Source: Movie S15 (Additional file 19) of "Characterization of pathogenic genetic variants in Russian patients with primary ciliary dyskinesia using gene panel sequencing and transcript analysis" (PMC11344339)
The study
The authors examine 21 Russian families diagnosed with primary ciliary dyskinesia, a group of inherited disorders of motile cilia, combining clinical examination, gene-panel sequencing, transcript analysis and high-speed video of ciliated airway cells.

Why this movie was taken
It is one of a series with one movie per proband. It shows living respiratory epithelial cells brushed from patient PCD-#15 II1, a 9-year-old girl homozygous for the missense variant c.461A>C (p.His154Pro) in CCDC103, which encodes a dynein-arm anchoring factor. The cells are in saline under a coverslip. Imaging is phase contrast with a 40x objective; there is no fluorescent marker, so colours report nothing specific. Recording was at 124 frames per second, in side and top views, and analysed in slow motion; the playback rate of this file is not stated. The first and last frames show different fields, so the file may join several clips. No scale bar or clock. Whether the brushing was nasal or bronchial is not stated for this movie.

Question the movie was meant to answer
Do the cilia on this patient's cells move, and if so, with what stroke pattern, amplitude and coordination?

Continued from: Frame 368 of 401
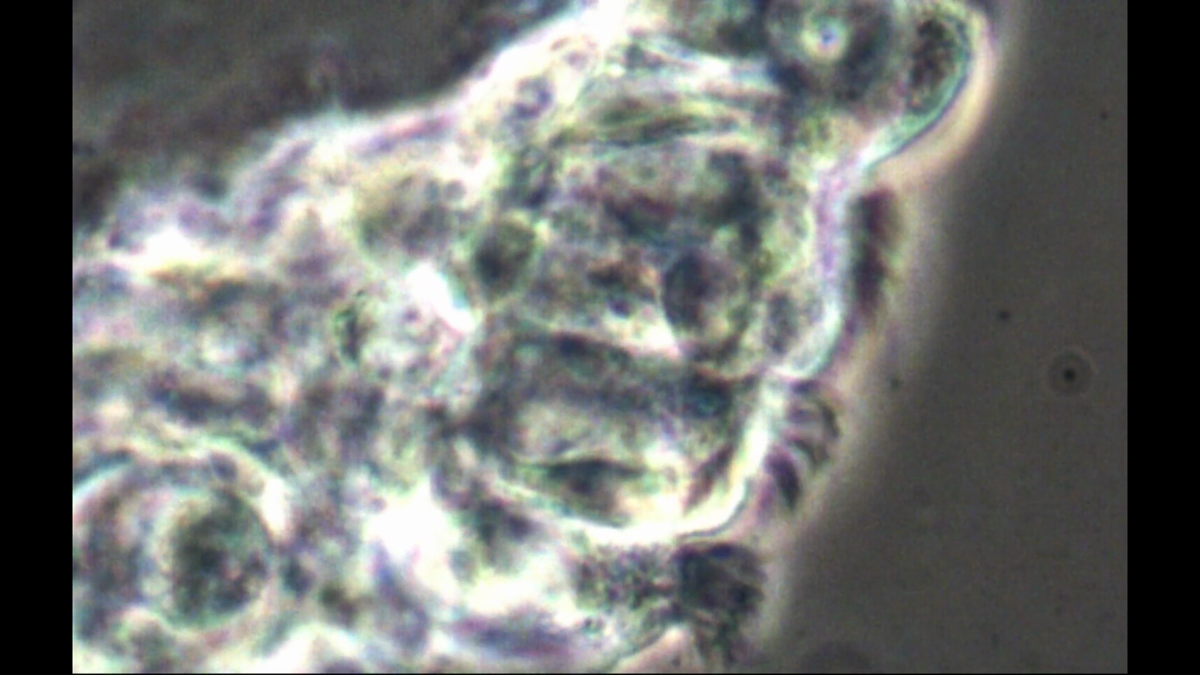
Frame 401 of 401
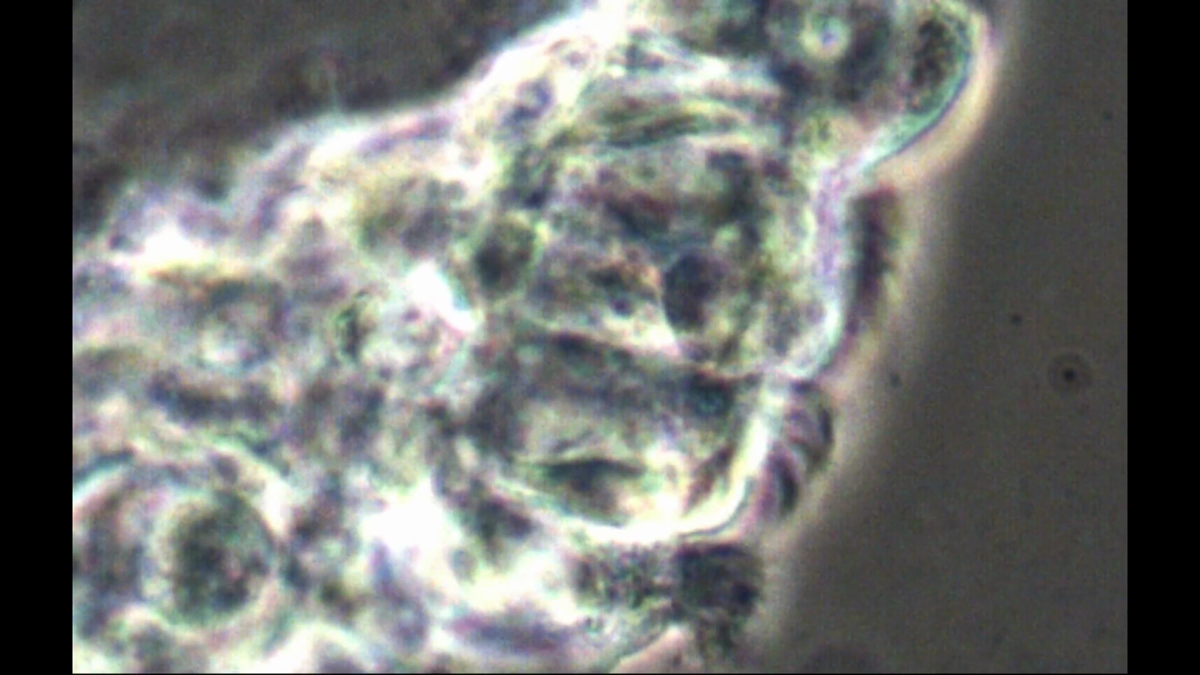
The middle patch's cilia complete about three regular out-and-back cycles, one every 11 frames or so, so the retained dynein activity sustains a steady beat. Shafts unfold from a packed slant into separate arches, then fold back somewhat faster, as recovery and power phases would. The upper patch beats every 10 frames. The lower tuft moves from compact to spread near frame 379 and back near 392, about half a cycle for more than one of its neighbour's.

In this clip about two frames in thirteen are repeats of the one before. Allowing for them at 124 frames per second, the upper patch beats near 14 times per second, the middle near 13 and the tuft near 5. Against healthy children, with 5th to 95th percentiles of 6.3–13.5 Hz (PMC7545929), the tuft is slow and the upper patch fast, although temperature here is unknown. One speck farther out creeps away from the border while the ringed one stays put, so weak flow or diffusion is possible.

Overall, the cilia bend rhythmically, but adjoining patches differ almost threefold in rate. Uneven dynein-arm supply between cells would fit; reduced amplitude and impaired clearance remain unproven here.

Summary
Dynein arms slide neighbouring doublets in each cilium, and the axoneme converts that sliding into bending. CCDC103 helps supply those arms, by cytoplasmic assembly according to newer work (PMC13663681). In the first sheet (frames 1–166), cilia bend repeatedly over still cell bodies: middle cilia swing between an upright bunch and a lean every 10.6 frames, the end tufts clump and splay every 13.9, and far-patch shafts curve and tilt about every 13.4. They also rock a neighbouring clump of cells. At frame 167 the file cuts to a second group, seen more from the side. There the upper patch beats every 10.1 frames, the middle patch every 11.3 and the lower tuft only every 29.7. The first clip appears to lack about one recorded frame in five, and the second repeats about two in thirteen. Allowing for this at 124 frames per second, the file spans about 3.3 seconds; rates are near 9 (middle) and 7 (end and far patch) per second in the first sheet, and 14, 13 and 5 in the second. No patch runs down. Retained dynein activity probably drives this motion.

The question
The movie answers partly. Motility is clear: every ciliated patch examined beats in both groups (frames 1–166 and 167–401). Stroke pattern is largely visible: shafts bend along their length, middle cilia of the first sheet swing toward the end about twice as fast as they return (frames 118–124), and those of the second unfold curved, then fold faster (frames 204–213). These are probably recovery and power phases. The lower tuft is abnormal in timing, holding each of two postures and switching quickly (frames 186–260). Amplitude is unresolved; changes are smaller in the upper patch, yet its cilia flick outward briefly (frames 210, 230, 241), and there is no scale bar or healthy control. Coordination is good within a patch but not between patches, whose different rates exclude any fixed phase. Impaired clearance is not shown.

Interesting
1. Adjoining patches on one border beat almost threefold apart in rate (upper and middle patches against the lower tuft, frames 167–401). Arm supply may vary between cells despite one genotype, as partial and uneven arm loss in His154Pro nasal cilia suggests (PMC4518667, PMC9908957). The difference is certain, its cause is not; brushing damage could slow one cell. Immunostaining DNAH5 and DNALI1 in the cells just filmed would test it.

2. Most patches beat within or near the healthy range, 6.3–13.5 Hz in children (PMC7545929), and His154Pro children averaged 10.6 Hz (PMC4518667). Since cilia without outer arms beat weakly, giving slow, jerky swimming in Chlamydomonas (PMC5349678), many arms probably remain in the faster cells. An average frequency could then look normal while the slow tuft and the lack of shared rhythm go unnoticed. Confidence is moderate, because absolute rates depend on the missing and repeated frames. Full-rate recordings at controlled temperature, mapped patch by patch, would test this.

3. A speck near the border jitters at the rhythms of both adjacent patches, one farther out rocks with the middle patch and creeps outward by about half a cilium's length, and whole sheets or clumps are rocked (frames 1–401). The strokes deliver force, but mismatched rhythms may stir more than they transport. Confidence is low: few particles were seen, and the ringed one is probably stuck. Tracking beads over patient and control cultures would test it.

